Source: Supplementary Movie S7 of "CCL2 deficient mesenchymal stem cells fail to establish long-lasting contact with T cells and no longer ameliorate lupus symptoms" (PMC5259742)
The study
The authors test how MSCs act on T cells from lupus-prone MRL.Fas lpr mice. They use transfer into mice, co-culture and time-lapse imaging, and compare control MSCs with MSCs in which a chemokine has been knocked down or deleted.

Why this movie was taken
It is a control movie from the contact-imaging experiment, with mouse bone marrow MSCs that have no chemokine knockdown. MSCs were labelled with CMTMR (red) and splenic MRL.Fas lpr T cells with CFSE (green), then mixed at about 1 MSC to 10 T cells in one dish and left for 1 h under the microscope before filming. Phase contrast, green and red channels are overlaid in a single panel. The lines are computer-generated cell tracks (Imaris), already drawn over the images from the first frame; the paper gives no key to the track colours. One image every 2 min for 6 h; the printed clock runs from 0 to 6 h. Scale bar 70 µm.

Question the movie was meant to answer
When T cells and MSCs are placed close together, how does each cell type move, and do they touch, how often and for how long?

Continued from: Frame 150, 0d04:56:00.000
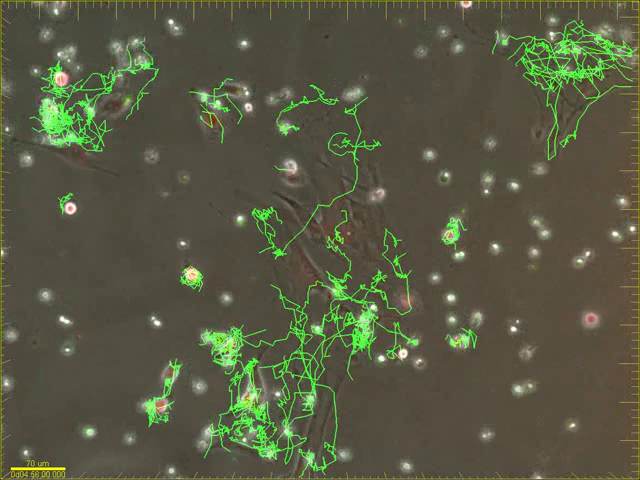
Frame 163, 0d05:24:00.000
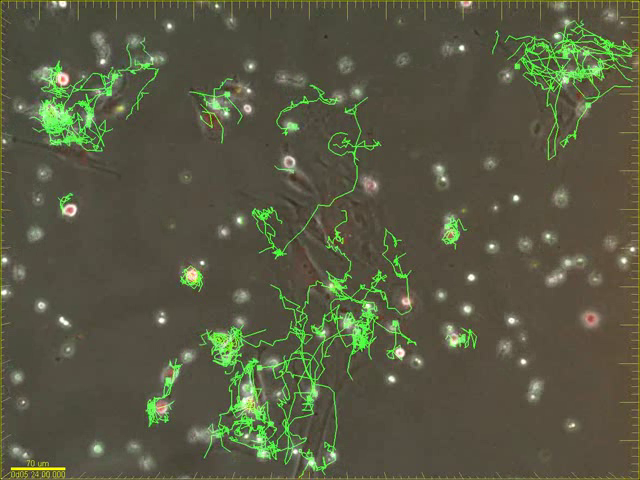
The rounded MSC up and left of the large central one now forms two separate bodies. By about 5 h 10 min a dark spindle has spread beside a small, bright, round body, and at 5 h 24 min both persist and carry CMTMR. A division with unequal re-spreading is the likeliest reading; a second MSC pulling away from an injured one would look similar. No T cell touches them.

T cells continue to turn over at the compact MSCs on the right. At the one right of centre, the T cell that left below stops roughly 35 µm away, while a pale body, probably another T cell, stays at the upper border from about 5 h to the end. At the CMTMR-labelled cell below, one T cell is about 40 µm away, and a second edges down to its upper-left border by about 5 h 12 min and is still there.

In the lower-central group, one spread MSC has drawn its CMTMR-rich body together, sliding it along the cell since about 4 h 20 min, and is now compact and phase-bright with T cells still against it. Together these show MSC adhesion being remodelled, not simple anchorage; no T cell clearly triggers it.

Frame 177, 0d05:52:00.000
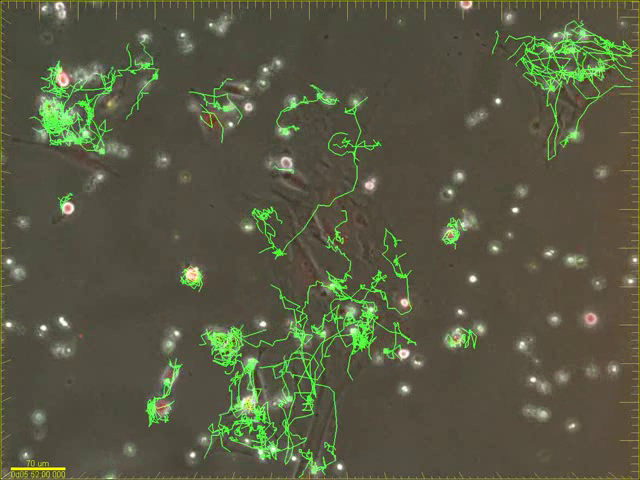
T cells again combine passing and staying. Near the isolated compact MSC in the left group, two T cells come together by about 5 h 34 min and travel roughly 50 µm past its upper side, near 3 µm/min, with no clear contact. Any attractant was evidently too weak, or not sensed, to turn them, although part of their motion may be the drift shared by loose T cells. By 5 h 48 min the MSC extends a phase-dark process from its lower left, still present at 5 h 52 min; its earlier extensions retracted.

A small, bright, rounded T cell closes slowly on the bright compact CMTMR-labelled cell left of centre, touches its upper right border at about 5 h 28 min and is still there at 5 h 52 min. It hardly moves along the surface, unlike the earlier circling cell, so it may be firmly attached or simply less motile, perhaps dying.

Around the upper-right spread MSC, T cells are now at their most numerous, with about eight over or beside it, compared with one or two until about 3 h 40 min. Several also line up beside the rounded MSC in the upper left group by 5 h 48 min. Drift delivering loose cells and MSC adhesion holding them could explain both; attraction is not excluded.

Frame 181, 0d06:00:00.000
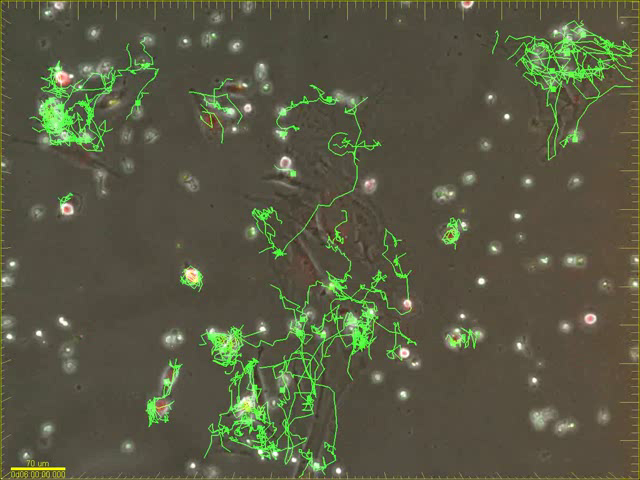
T cells finish the six hours still regrouping, while some stay with MSCs. Under the upper-left spread MSC, a close row of T cells moves off into open ground and by 5 h 58 min splits into three cells, ending roughly 30 to 40 µm apart. By contrast, several T cells remain over the upper-right spread MSC, and the small bright one at the compact CMTMR-labelled cell left of centre is still attached after about 30 minutes. Far from MSCs at lower right, several T cells close into a clump, so gathering does not need an MSC; T cell-T cell adhesion, shared drift or chance could explain it.

Another T cell moves about 45 µm, near 6 µm/min, onto a faint small body, possibly a dying cell or remnant, and moves past it. The pair near the isolated compact MSC stays together and pivots without joining it, while that MSC seems to extend a thin margin on its right.

Overall, these control MSCs receive both visits of 10 to 25 minutes and mobile contacts of one to two hours; neither chemokine guidance nor suppression is shown.

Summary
T cells search among slowly remodelling MSCs, and many that touch an MSC keep crawling on it for a long time, probably on renewable integrin adhesions. One T cell moves over the lower-left MSC pair from 0 h to about 1 h 50 min. The bright compact MSC left of centre holds at least one T cell from 2 h 58 min to 4 h 34 min, and the compact MSC right of centre from about 3 h 10 min to 4 h 54 min. Other visits last 10 to 25 minutes. T cells become more numerous over the upper-right spread MSC, from one or two until about 3 h 40 min to about eight by 5 h 45 min. Headings are mixed at first, but after about 3 h loose T cells share one direction while those over the lower-central MSCs do not, so later travel is partly drift. Neither chemokine guidance nor suppression is shown.

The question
The movie largely answers it. T cells are the faster partner, with bursts of about 4 to 10 µm/min; compact MSCs stay nearly in place, and spread MSCs slowly remodel (compare 0 h, 1 h 34 min, 4 h 14 min and 6 h). They do touch, repeatedly: the isolated compact MSC receives four visits of about 16 to 25 minutes (from 0 h 28 min, 1 h 22 min, 2 h 28 min and 3 h 8 min), then none clearly. Other MSCs keep a T cell for about 95 to 110 minutes. Contact is mobile, not arrested. Identity can swap when two T cells share an MSC, many T cells carry no track, and overlap is not proof of adhesion. This movie alone lacks the knockdown comparison.

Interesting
First, T cells on MSCs appear to resist a drift that carries their neighbours (3 h to 6 h), a natural test of adhesion. Confidence is moderate, because the cause of the drift is unknown; test with controlled flow and LFA-1 or VLA-4 blockade.

Second, one MSC rounds at 4 h 14 min, shrinks to a bright body at 4 h 34 min, then yields a dark spreading cell and a round one by 5 h 10 min. Division is likely, injury possible. Confidence is moderate; test with a nuclear label and viability dye.

Third, CFSE-rich bodies move onto two upper-left MSCs (about 30 min, and about 4 h 30 min to 5 h 20 min) and stay over their CMTMR signal. Uptake of T cell debris is one guess. Confidence is low; test with confocal sections and a pH-sensitive label.

